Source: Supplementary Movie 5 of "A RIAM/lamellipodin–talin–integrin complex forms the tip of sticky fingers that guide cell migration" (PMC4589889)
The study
The authors use bimolecular fluorescence complementation (BiFC) in living cells to look for a complex of an MRL adaptor protein (RIAM or lamellipodin), talin and integrin, and ask where it is found, how it is regulated and what it does in cell protrusion.

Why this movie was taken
It is part of the basic description of the BiFC signal in different cell types; PtK1 (rat kangaroo kidney epithelial) cells were used because they form large lamellipodia. Cells express RIAM joined to one half of the Venus fluorescent protein, integrin αIIbβ3 with the other half on the αIIb tail, and mCherry-LifeAct, which marks filamentous actin. Venus is designed to fluoresce only when its halves come close together. Cells were plated on fibrinogen for 2 h, then filmed by TIRFM, which images close to the coverslip. Left panel: LifeAct (grey); middle: BiFC (grey); right: overlay, LifeAct red and BiFC green. No clock is printed; the methods give 5 s intervals for 1–3 min for TIRFM in general. Scale bar 5 µm.

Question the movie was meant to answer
Where in the cell is the BiFC signal, how is it placed relative to actin, and does this change over time?

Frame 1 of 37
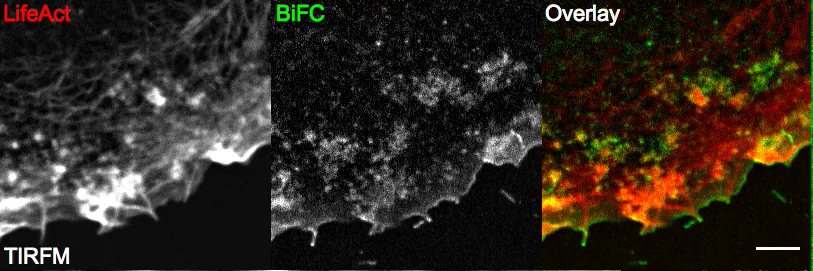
The ventral edge of this PtK1 cell is where actin assembly is coupled to adhesion. At such edges, Arp2/3 and Ena/VASP-type factors typically build filaments against the membrane, while talin binds integrin β tails, activating them for ligand and linking them to actin. RIAM, a Rap1 effector, can bring talin to the membrane, and αIIbβ3 gives the cell a receptor for the fibrinogen beneath it. Venus reports RIAM and αIIb close together; talin itself is unlabelled. Because complementation is usually close to irreversible, the signal marks where complexes are, not necessarily where they formed or whether they are still active.

The cell already holds these complexes in two places. A thin BiFC line follows the free margin and brightens at the tips of several small spikes, extending slightly beyond the strong LifeAct signal, as expected for complexes at the membrane ahead of the dense actin. Further back, BiFC gathers in mottled patches that only partly match the actin clumps, perhaps adhesions or membrane pools. Actin is dense in clusters near the edge, with spike-like bundles there and a looser filament mesh deeper in. BiFC-positive streaks lacking obvious LifeAct lie outside the cell, possibly membrane left on the substrate. Whether the edge is advancing or retracting cannot yet be told.

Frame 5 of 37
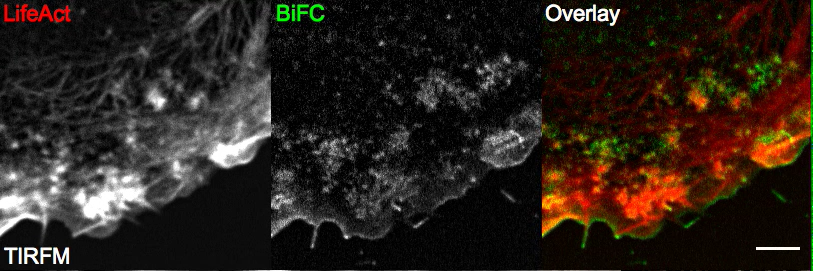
The cell is advancing its margin locally: beside the central actin cluster, a narrow pointed projection widens over four intervals into a thin veil, moving its border up to about 2 µm. The rounded actin-rich lobe further along also pushes out by nearly 1 µm. Elsewhere the edge gives ground: the BiFC-tipped spike beyond the veil, which ended close to an outside streak, withdraws and leaves a notch, and the concave arc on the far side of the long spike recedes by about 1 µm. So neighbouring stretches only a few micrometres apart are in opposite states. The veil contains much less LifeAct than the cluster behind it, consistent with a young lamellipodium, probably pushed by new filament assembly against the membrane, although assembly is not measured here.

The RIAM–αIIb complexes stay on this moving border, so the BiFC line travels with the membrane rather than marking a fixed site. This could reflect transport of existing complexes, recruitment of new ones, or both. The rim is fainter along some of the margin, so its strength does not simply follow protrusion. The deeper BiFC patches keep their places, suggesting a less mobile pool, perhaps adhesion-associated. Near the edge, the rounded lobe changes its BiFC pattern around a fixed bright arc, and a short BiFC bar appears near the withdrawn spike.

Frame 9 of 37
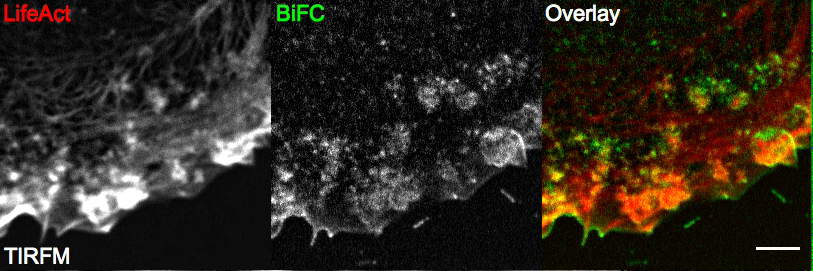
The ventral side of the cell is reorganising as well as its margin. Within the central actin-rich area, RIAM–αIIb complexes form a short bar that bends into an arc, opens into a ring about 2 µm wide, then merges into a broader patch within about 20 s. LifeAct briefly forms a matching ring before filling in, while darker gaps open elsewhere in the cluster. Known adhesive actin waves differ: in U2OS cells integrin follows actin by more than a minute and does not form rings (PMC3206032). A small, short-lived actin and adhesion structure is possible, as is membrane folding at the withdrawing edge, which could also produce a ring in TIRF. In the rounded patch nearer the other end, the bright BiFC arc stays in place but lengthens toward the margin, which becomes pointed there.

The edge beside this ring is already retreating: between the new veil and the next lobe, the margin pulls back by about 1 µm. The veil itself flattens into a straighter, angular border that keeps its BiFC rim. One BiFC-tipped spike drifts steadily toward its long neighbour, narrowing the arc between them, so these complexes also follow laterally moving membrane.

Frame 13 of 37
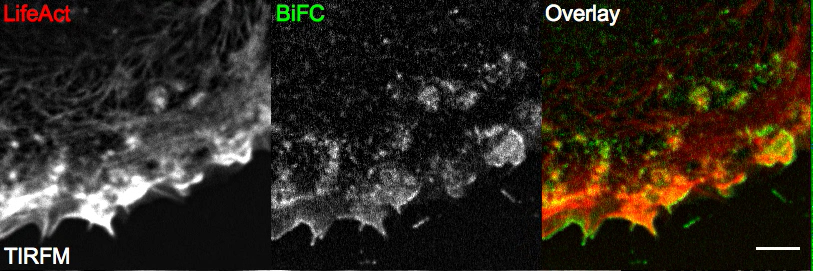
The cell now withdraws much of the margin it had just extended while starting to protrude next to it. The young veil's flat border bows inward from the first interval, by up to 1.4 µm, leaving its corner as a tapered spike with a LifeAct-rich base, and the thin margin toward the rounded patch pulls back into separate lobes. Probably the membrane retreats between points still held by adhesion or stiffened by actin bundles, though neither tension nor adhesion is measured.

RIAM–αIIb complexes still line this retreating membrane and even brighten into a crescent along the concave edge of the central cluster, so the BiFC rim is not specific to protrusion. At the same time, a thin BiFC-rimmed, LifeAct-poor veil advances about 1.3 µm into the arc on the far side of the long spike, which had been receding until then. The drifting spike comes right up against that spike. Short BiFC-positive spikes also appear late beside the corner and on the next lobe.

At the other end, the pointed margin rounds off and BiFC fills the patch, which keeps a bright border. The streaks outside stay fixed, consistent with material left on the substrate.

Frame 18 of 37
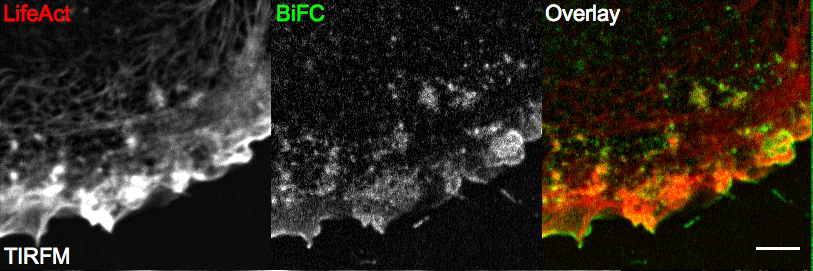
The cell is protruding again where it had just retreated. A thin veil appears in the notch beside the tapered corner spike and fills most of it over the next few intervals, leaving the spike as a shallow corner, while the veil on the far side of the long spike, now merged with its neighbour, gains another micrometre. Between the merged spike and the corner, the margin soon stops receding and holds almost still, but the actin bundle that had lined it moves rearward by about 1 µm in 25 s, with a LifeAct-poor strip filling the space in front. Actin there is travelling back from the edge, probably by retrograde flow, while new growth just keeps pace. RIAM–αIIb complexes give only a weak rim on the notch veil but remain clear at the merged spike's tip, so protrusion does not require a uniformly bright BiFC line.

Inside, the actin rings about 2 µm wide in and beside the cluster blur, while BiFC becomes a broader, diffuse patch and a nearby column breaks into puncta. Probably adhesive actin structures are turning over, with complexes redistributing within the membrane. Several actin foci and deeper BiFC patches hold position, supporting a longer-lived pool alongside the remodelling one.

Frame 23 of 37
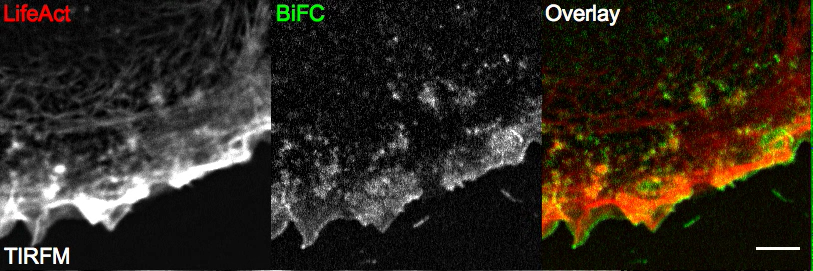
The cell goes through another local cycle, withdrawing several stretches of margin and then protruding from the same sites. Over the first three intervals it loses about 10 µm² of contact area in view: the veils on both sides of the long spike and in the corner notch pull back by about 1 µm, and LifeAct concentrates into bright arcs along the retreated border. New LifeAct-poor veils then spread beyond these arcs, while the corner sends out a sideways flap whose gap fills in. In fibroblasts, myosin II activity behind the lamellipodium is needed for such cycles, and inhibiting its activating kinase suppresses them (PMC4167701). Something similar is plausible here, but myosin is not shown.

RIAM–αIIb complexes are present across the new veil beside the spike as well as at its rim and spike tip, so they enter young protrusions before dense actin does. Further along, separate lobes smooth into a straighter, actin-rich margin with a BiFC rim. The rounded BiFC patch behind it loses its sharp outline but stays as bright and keeps its inner arc, while an oval actin ring opens in the central cluster. One deep patch persists, but the other and the patchy band behind the long spike have lost half or more of their signal, so the inner pool is long-lived only in places.

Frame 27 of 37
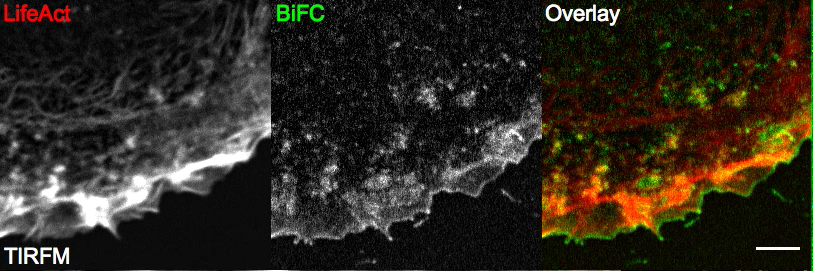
The cell shifts from patchy cycling to broader protrusion, advancing most of the margin together. The veil beside the long spike fills its arc, moving up to 2.3 µm over four intervals until the spike is a LifeAct-positive rib behind a straighter border, its tip split into a few short BiFC-tipped spikes that hardly advance. Beyond the corner, separate veils spread up to about 2 µm and join into a scalloped sheet. The dense actin arcs creep back by only about half a micrometre or less, so new LifeAct-poor lamellipodium is probably being built ahead of an older network. The corner briefly forks, then keeps one spike as its notch fills.

RIAM–αIIb complexes now line nearly the whole advancing border as a thin rim, clearly separated from the dense actin. They do not all travel with it: beside the rounded patch, a second BiFC line, at least as bright as the new rim, stays on the dense actin arc at the former margin. Part of the edge pool is probably left behind with the older network. Inside, complexes become more concentrated within the oval, actin-poor opening. This is unlike a classical podosome, where an actin core is surrounded by integrin and adaptors, and shows again that BiFC enrichment does not require dense actin.

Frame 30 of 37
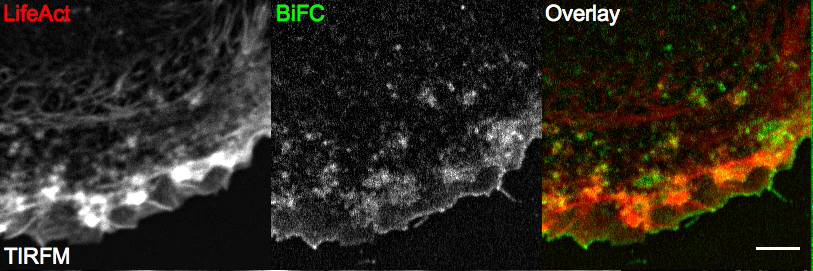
The cell keeps advancing and closes the gaps between its separate veils, so the scalloped margin becomes a nearly continuous sheet. The steep notch beside the next lobe fills over three intervals, while its BiFC-tipped point drifts about 1.5 µm sideways. The corner spike shortens as membrane fills in beside it. Behind this border, dense actin remains in clusters separated by rounded, LifeAct-poor pockets and thin ribs. Probably the former arcs and spike bundles are left behind as new lamellipodium spreads around them.

RIAM–αIIb complexes still form a thin leading rim, strongest at angular points, with only weak signal in the pockets. The BiFC line left at the former margin breaks up and gathers into a patch beside a dense actin focus, so the complexes left behind join the ventral pool. Toward the other end, the margin advances a little over 1 µm while its angular point shifts about 2 µm along the edge to meet one of the fixed BiFC streaks. This fits the cell spreading back over ground it once occupied, though contact does not prove the streak is a remnant.

Further in, the rounded BiFC patch grows more mottled around its short bright arc, and a small gap opens in the central actin cluster, so ventral remodelling continues alongside protrusion.

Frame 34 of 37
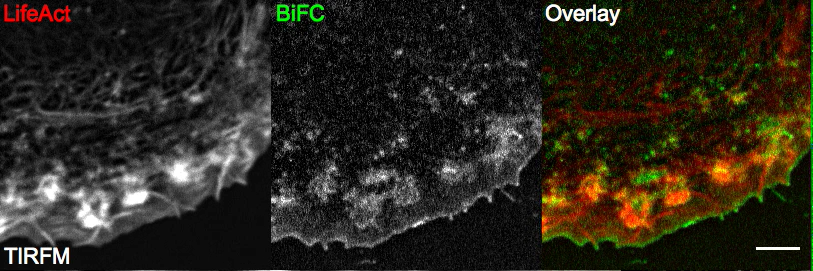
The cell extends its lamellipodium along two stretches at once. In the remaining concave part near the rounded BiFC patch the border moves nearly 2 µm and leaves an angular corner, and along the middle of the margin it advances about 1.6 µm. Beside the angular corner, a point lengthens outward while drifting sideways, and a straight LifeAct bundle becomes distinct behind its BiFC-bright tip. This suggests filopodium-like bundling within the growing sheet. The dense actin band behind it loosens into foci and ribs, perhaps because filaments disassemble or spread, though TIRFM would also dim actin lifted off the glass.

RIAM–αIIb complexes follow the new border and mark several short spikes, with weaker signal across the veil. The point separates from the streak it had met while the streak stays put, further evidence that the streak is not part of that moving edge. In the middle stretch, the margin runs onto another streak, and the BiFC segment there becomes nearly twice as bright as the streak alone.

Inside, one BiFC patch condenses onto an actin focus, while the actin-poor opening becomes still richer in BiFC than its surroundings. Ventral complexes therefore have no single relationship to dense actin. The rounded patch dims by about a quarter, but a short BiFC bar persists in it.

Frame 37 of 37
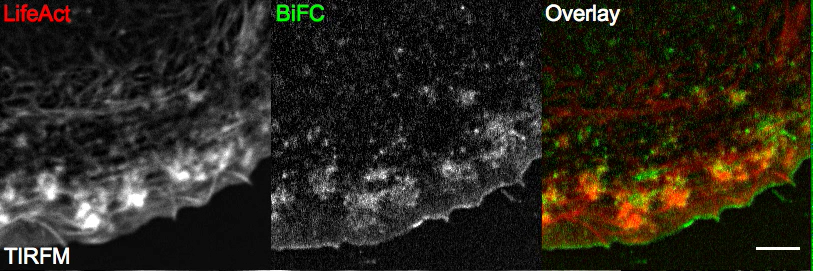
The cell keeps smoothing its margin, but most of it is now nearly still. The main advance is on the far side of the long spike, where lamellipodium fills the concave arc by about 1.3 µm until the spike is almost flush. Its tip slides sideways by just over 1 µm while a neighbouring point is absorbed, and its LifeAct bundle becomes an internal rib, thinner toward the tip. Probably branched assembly beside the bundle absorbs it, with lateral flow or uneven growth tilting it. Beyond the corner the border straightens differently: hollows fill by about 0.6 µm while the small spikes between them pull back by a similar amount. Behind, one dense actin focus gains a separate neighbour.

RIAM–αIIb complexes still form a thin rim on the border, with a bright segment where it met the streak. Inside, BiFC stays concentrated in the actin-poor opening, at about three times its surroundings, and the short bar persists. The deeper patches are now much weaker than at the start, one by about half and the band behind the long spike by about four-fifths, while the outside streak keeps most of its brightness, so bleaching alone does not explain their loss. Across the movie, complexes track the membrane edge through protrusion and retraction, ahead of dense actin, alongside a changing ventral pool. Location alone cannot show that they drive protrusion.

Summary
The cell's ventral edge couples actin assembly to adhesion on fibrinogen. RIAM can bring talin to integrins, and the BiFC signal reports RIAM–αIIb proximity; talin is not labelled. Times assume the general 5 s interval, giving about 3 min. At the start, complexes line the margin, brighten at spike tips and form inner patches. By frame 5 (~20 s) a veil has advanced about 2 µm while a nearby spike withdraws, and in frames 6–9 ventral complexes form a short-lived ring. Between frames 5 and 13 (~20–60 s) much of the new margin withdraws, and until frame 22 (~105 s) the cell cycles locally between protrusion and retraction, with one actin bundle moving about 1 µm rearward and later arcs condensing along the retreated edge. From about frame 23 to 37 (~110–180 s) it advances broadly, gaining about 65 µm² in view: LifeAct-poor veils spread, join and smooth the margin, leaving dense actin as foci and ribs behind. Probably new filaments push the membrane while older networks are remodelled. Complexes stay at the moving edge throughout, although some remain on the old margin when a new veil leaves it. One bright arc in the rounded patch keeps its place for most of the movie, while several deeper patches fade by half or more. The outside streak keeps most of its brightness, so this is not mainly bleaching.

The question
BiFC marks a thin line at the cell margin, spike tips and patches on the ventral membrane. The edge line lies ahead of dense actin, most clearly in frames 23, 27, 30 and 37, although weaker LifeAct occupies the veils. Inner patches variously overlap actin or fill actin-poor openings (frames 9, 27, 34). The distribution changes: the rim follows protrusion and retraction, and inner patches remodel. The movie answers clearly for position and movement in this one cell. It answers only partly for the complex itself, because talin is unlabelled, BiFC is nearly irreversible, and no membrane marker or non-binding control is shown here. In the same study's U2-OS movies, talin overlaps BiFC at protrusion tips but vinculin does not, and an integrin with a ligand-binding mutation still gives tip signal, so a bright rim need not mean ligand-bound adhesion. This movie does not establish function.

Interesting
1. Complexes briefly form a ring about 2 µm wide together with actin (frames 6–9), and later concentrate inside an actin-poor opening (frames 27–37). The second pattern is the reverse of a podosome, and neither matches adhesive actin waves, in which integrin trails travelling actin by more than a minute without ring structure (PMC3206032). I am confident they remodel, but unsure what they are. Dual TIRFM with a membrane marker, vinculin or Arp2/3, plus Arp2/3 inhibition, would help.

2. BiFC-positive streaks without obvious LifeAct stay fixed outside the cell, and the advancing margin reaches two of them (frames 29–31 and 31 onward). They could be integrin-containing membrane left by earlier retraction, and might guide re-spreading. Their immobility is clear; their origin and influence are guesses. Longer filming from before deposition, a membrane dye and electron microscopy would test this.

3. Complexes stay on the edge during retraction as well as advance, some weakly marked veils still protrude, and in frames 24–28 a bright BiFC line remains on the former margin before gathering into a ventral patch. They may keep the edge ready to adhere rather than set its direction, and the edge may feed the ventral pool. I am confident of the pattern, not the role. Kymographs correlating edge velocity with BiFC normalised to membrane, photobleaching of the rim, and a RIAM mutant unable to bind talin would test it.

